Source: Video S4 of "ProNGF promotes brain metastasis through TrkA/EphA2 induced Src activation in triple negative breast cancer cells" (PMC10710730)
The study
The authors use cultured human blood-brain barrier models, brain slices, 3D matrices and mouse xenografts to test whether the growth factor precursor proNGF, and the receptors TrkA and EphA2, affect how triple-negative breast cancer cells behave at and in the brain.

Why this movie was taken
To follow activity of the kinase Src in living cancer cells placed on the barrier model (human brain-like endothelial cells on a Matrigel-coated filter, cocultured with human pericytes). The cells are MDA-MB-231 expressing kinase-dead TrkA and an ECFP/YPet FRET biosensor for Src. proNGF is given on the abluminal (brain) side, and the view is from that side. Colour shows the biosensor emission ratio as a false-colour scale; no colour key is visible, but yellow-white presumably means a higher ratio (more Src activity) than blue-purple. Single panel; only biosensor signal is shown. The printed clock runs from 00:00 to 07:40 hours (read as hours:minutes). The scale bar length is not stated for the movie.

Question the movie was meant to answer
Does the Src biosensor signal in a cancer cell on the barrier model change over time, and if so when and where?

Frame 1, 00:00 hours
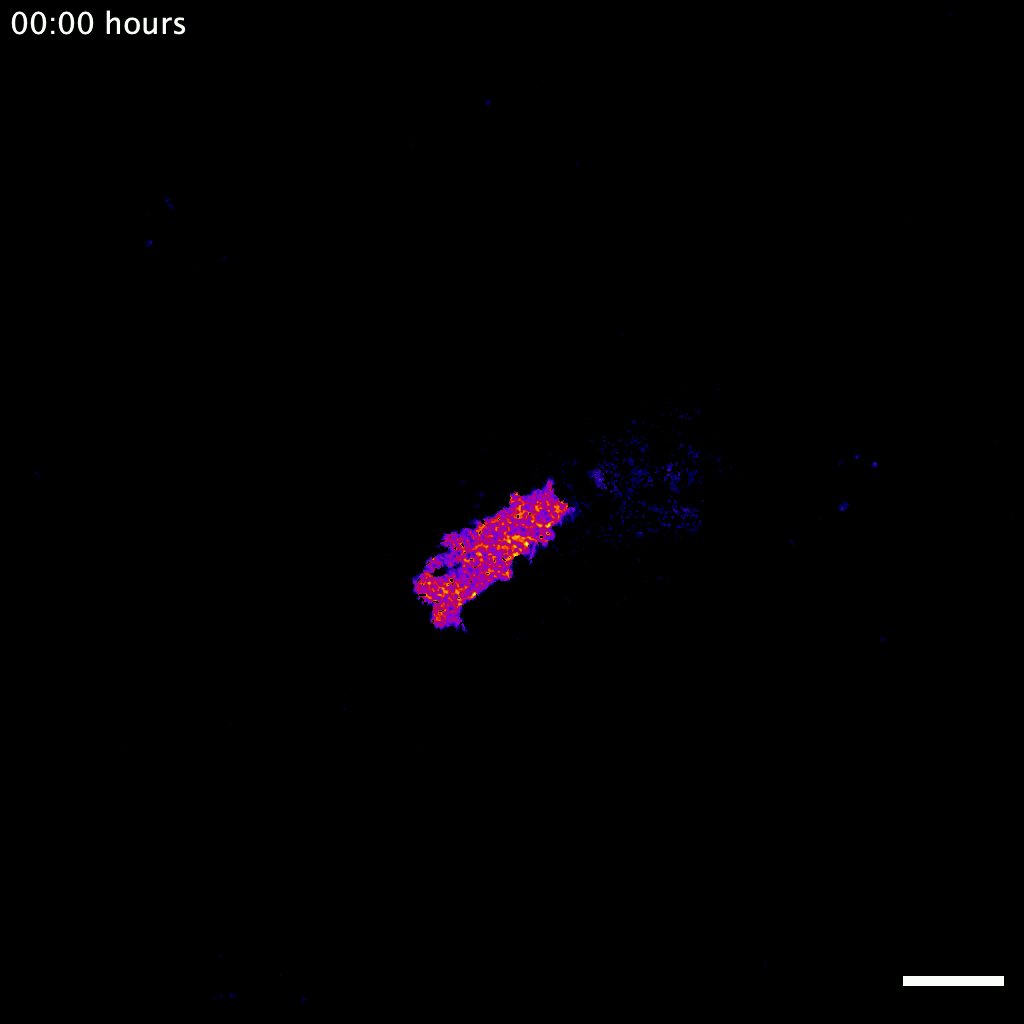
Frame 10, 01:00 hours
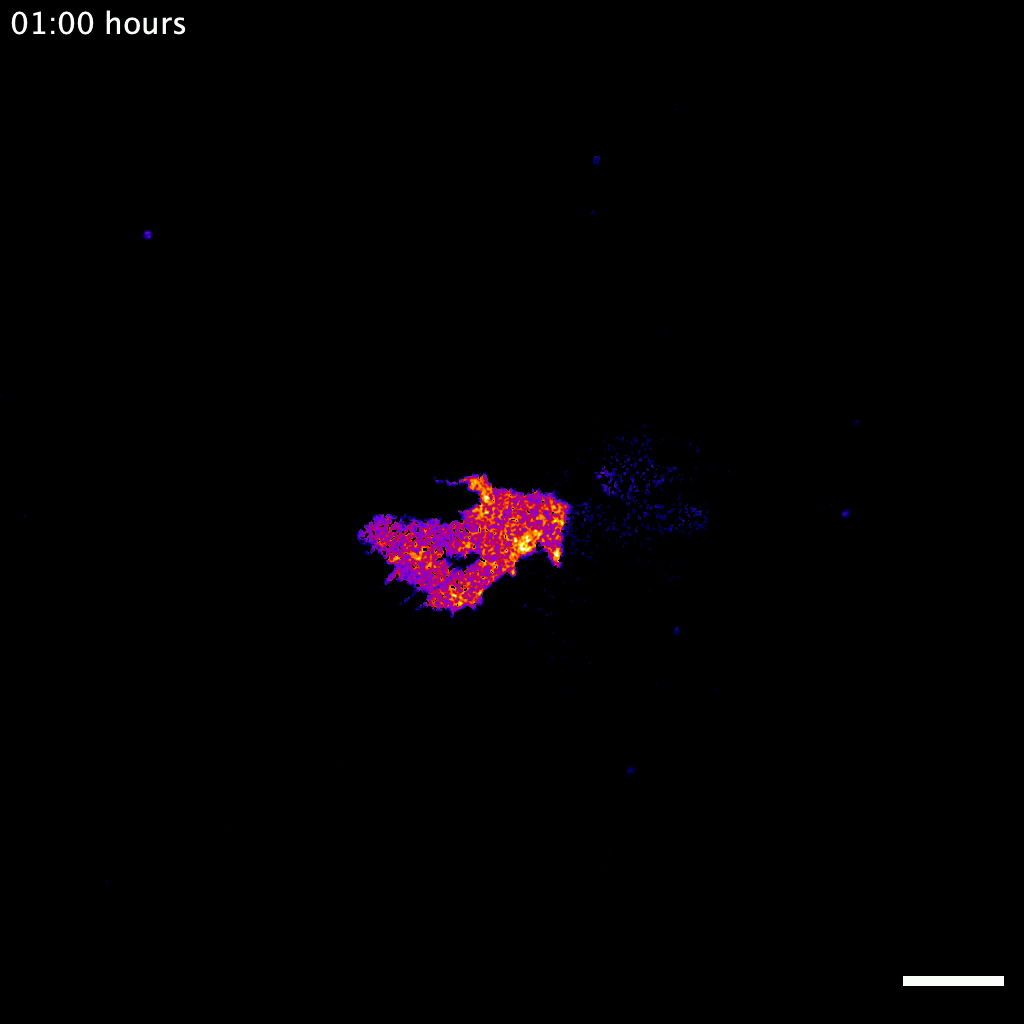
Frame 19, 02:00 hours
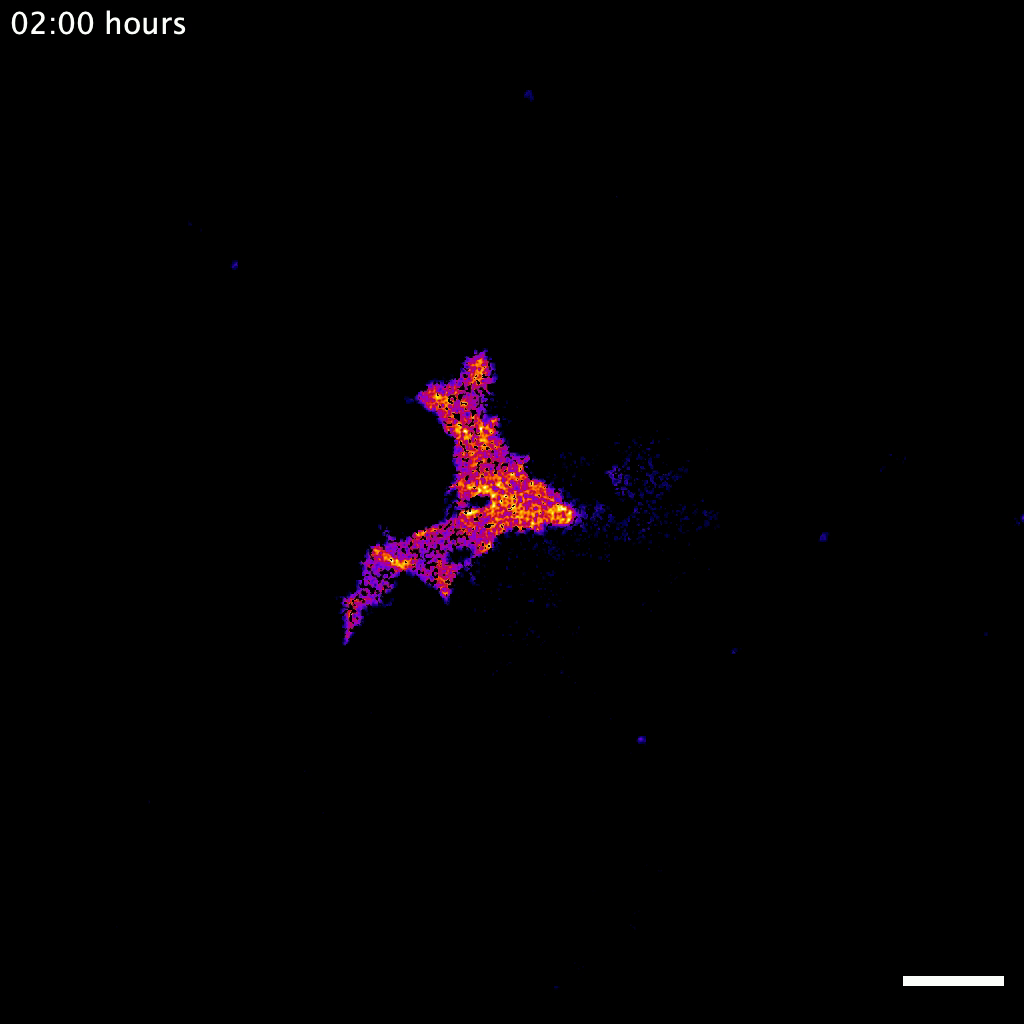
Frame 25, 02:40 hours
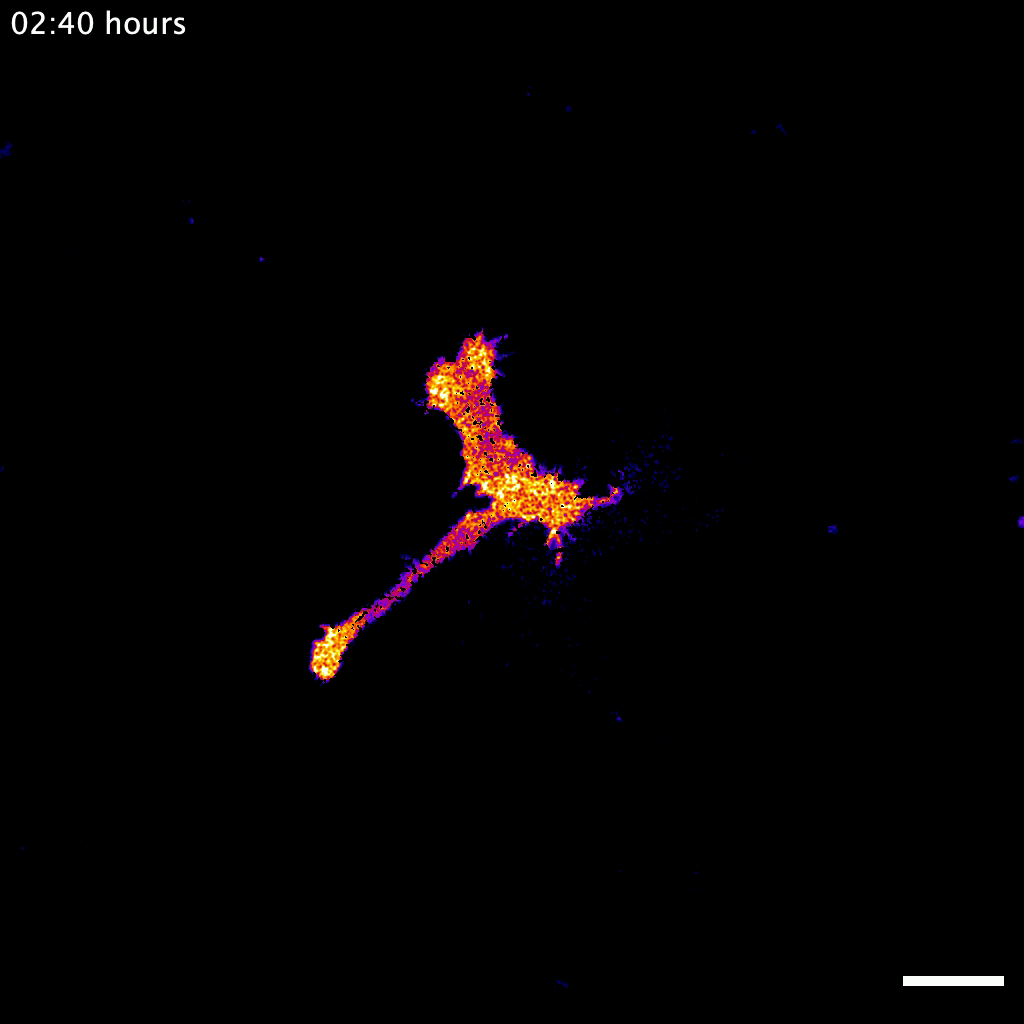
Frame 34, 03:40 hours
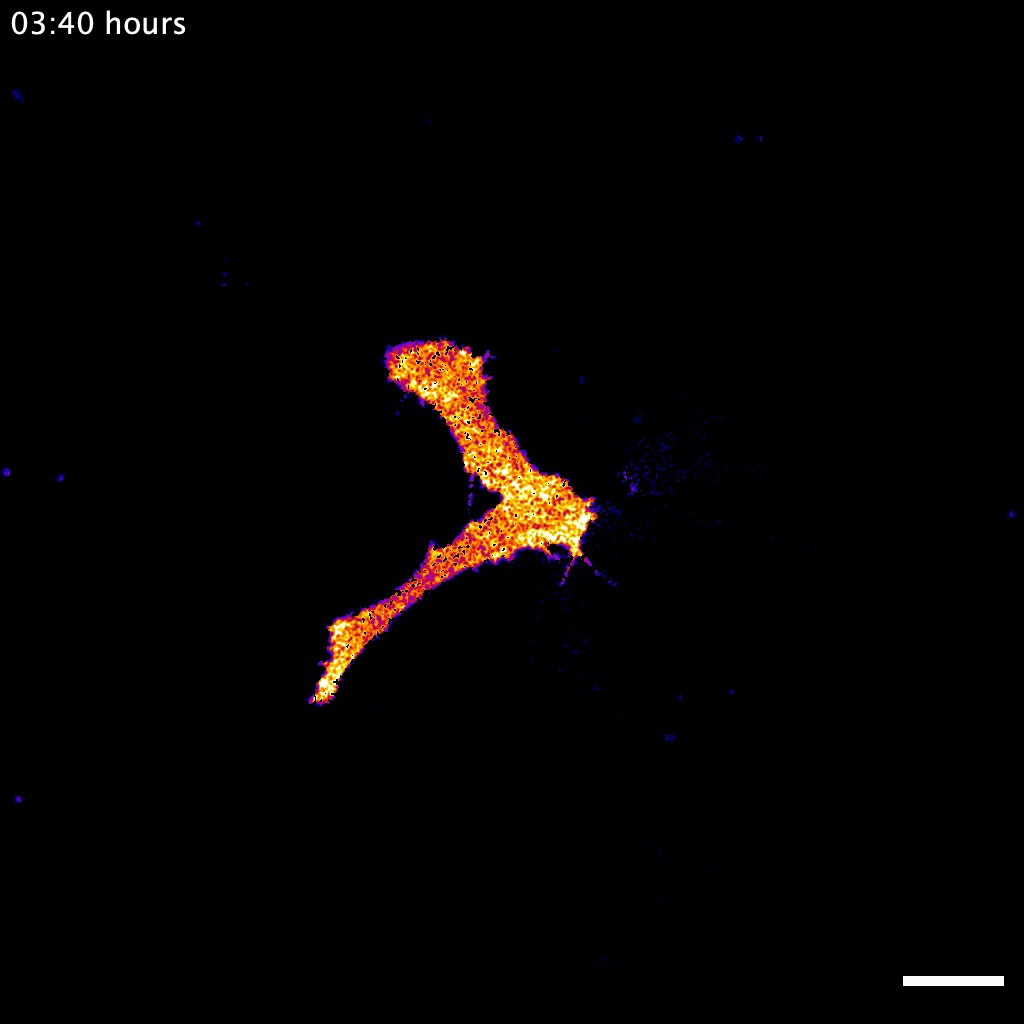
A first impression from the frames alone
The displayed ratio tracks brightness and thickness, so it may be partly an intensity map. Seen: the out-of-focus neighbour always sits at the bottom of the scale. Fine processes and almost the whole cell rim are also low, and dropped-out pixels pepper the cell when its value is low (01:20-02:00, 03:20) and become sparse from 04:00. Established: a background-corrected ratio should depend little on thickness or defocus, apart from noise at weak signal. Inference: background subtraction, thresholding or intensity-weighted display could turn more biosensor in the plane into apparent Src activation. Against a pure thickness effect, the slender shaft is already high at 04:00.

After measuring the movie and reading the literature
Apparent Src activation may partly follow focus
In one movie of one cancer cell, the largest jumps in the colour said to show Src activity coincide with fading of a blurred neighbouring cell, and that neighbour looks active in one focal plane and nearly inactive in another, so a change of focus or an image-processing effect may account for part of the reported activation.

A cancer cell sits below a model blood-brain barrier and its Src-sensor colour goes from purple to yellow-white. The first reader suspected that colour partly follows brightness and thickness. The deciding tests, raw channels and a mutant sensor, cannot be run on these files, so any cause is inferred, for one cell in one movie.

Only 24 of 72 frames are distinct; colours were inverted with an approximate table. The rim is low in 24 of 24 images; the neighbour is near the bottom of the scale in 20 and unlit in 4. Dropped-out pixels climb to 9.9% at 02:00, return to 8% at 03:20, and stay near 1% from 04:00. The description is confirmed, except that width hardly predicts value and value rises at fixed width.

Video S3 shows the same field and printed clock from the luminal plane. In 7 of 7 images up to 02:00 its bright cell reads 92-159 where the S4 neighbour reads about 30. A defocus-independent ratio would not readily give both, but registration is weak and the planes may cut different parts of a cell. Within S4, cell steps oppose neighbour-blur steps (r=-0.71), under four region choices and not in empty regions. Only 14-15 of 23 steps are opposed in sign: three large episodes carry it, up at 02:00-02:20, back at 02:40-03:20, up at 03:20-04:00.

Much went the other way. A second blur in S4, the ring cell and the faint process in S3 do not follow step by step. Dropout rose to 8% by 01:40 without a change in value or blur. At low dropout the early cell reads 88-103 and the late cell 185-197. Grain does not behave like photon noise in an intensity map, and S3 keeps high values amid dropouts. The low rim may be only smoothing against a zeroed background.

The paper reads S3 and S4 as Src activation during passage. Fig. 3F gives stills without quantification or raw channels; Fig. 2J's profiles reach zero although its bar starts at 1.0, suggesting suppression of weak pixels. False ratio gradients at weak signal are established (PMC8418531), so only the application here is new. The same sensor pair rose about 40% during adhesion in this cell line (PMC4935953), so real activation is plausible.

Commitment: focus and processing contribute materially, about 50%; nearly everything, about 10%; some real activation, about 65%. Raw stacks through depth with a phosphosite-mutant sensor would settle it.

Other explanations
R1. Real Src activation as the cell spreads or transmigrates: about 65% that some is present (not exclusive of the above). For: doubling at low dropout and matched width; persistence after 04:00; PMC4935953 reports about +40% ECFP/FRET for a focal-adhesion-targeted Src sensor in adhering MDA-MB-231; blots and acceptor photobleaching here support proNGF-induced Src activity off the barrier (Figs 2C, S4). Against: the largest rises coincide with another cell's blur; no control on the barrier.

R2. Pure intensity or thickness map: about 10%. For: low rim, low neighbour, dropouts. Against: weak width correlation, CV, high values with many dropouts in S3.

R3. The neighbour differs in Src activity between its two levels, and its blur fades because it moves or dims: about 35%. For: S3's own neighbour falls in parallel (level r=0.91); sign count near chance; failed predictors. Against: the reversal at 02:40-03:20 in step with the other cell.

R4. Laser or display-gain change: under 5%. Main cell and neighbour move oppositely.

R5. Rim low only from spatial smoothing and zeroed background: about 60%, for the rim alone. For: rim width similar early and late; grain correlated over 2-3 px.

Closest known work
Nearest: PMC8418531 (opened by passages): ratio images get false gradients at thin, weak cell edges from background subtraction and division by small numbers; out-of-focus light complicates background. Same: ratio depends on weak signal and geometry. Left as new: only the application to these movies, with the two-plane comparison and the step coincidence in one cell.
PMC9009774 (opened by passages): FRET-IBRA tracks foreground fraction and intensity per frame to flag processing failures. Same idea as the dropout trace; different sample and purpose.
PMC4935953 (opened by passages): ECFP/YPet Src sensor in MDA-MB-231, about 40% ratio rise during adhesion. Same pair and line; differs in focal-adhesion targeting and no barrier. The apparent 2-fold here assumes a linear bar.
PMC4531316 (opened by passages): states the Src ratio is independent of expression level; Src falls at protrusions of released endothelial cells.
PMC2517613 (opened by passages): membrane Src sensor and CFP/YFP method; no focus test in the passages read.
No paper making this criticism of these movies was found in 6 searches; this cannot exclude one.

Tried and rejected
Lateral width as driver: rejected. Dropout alone as cause of the rise: rejected. Shot-noise scaling as proof of an intensity map: not supported, inconclusive. White clipping: at most about 10% of interior pixels, not the cause; the zero clipping printed in a check used a threshold above the inverted table's top and is invalid. Smoothed registration as proof that the two neighbours are one cell: weak. Second blur, S3 ring and S3 process as step-locked focus markers: failed. Sign count of opposed steps: 14-15 of 23, not above chance. Permutation p values ignore serial correlation and the choice of regions after viewing. A check returned nothing; repeated as a check.

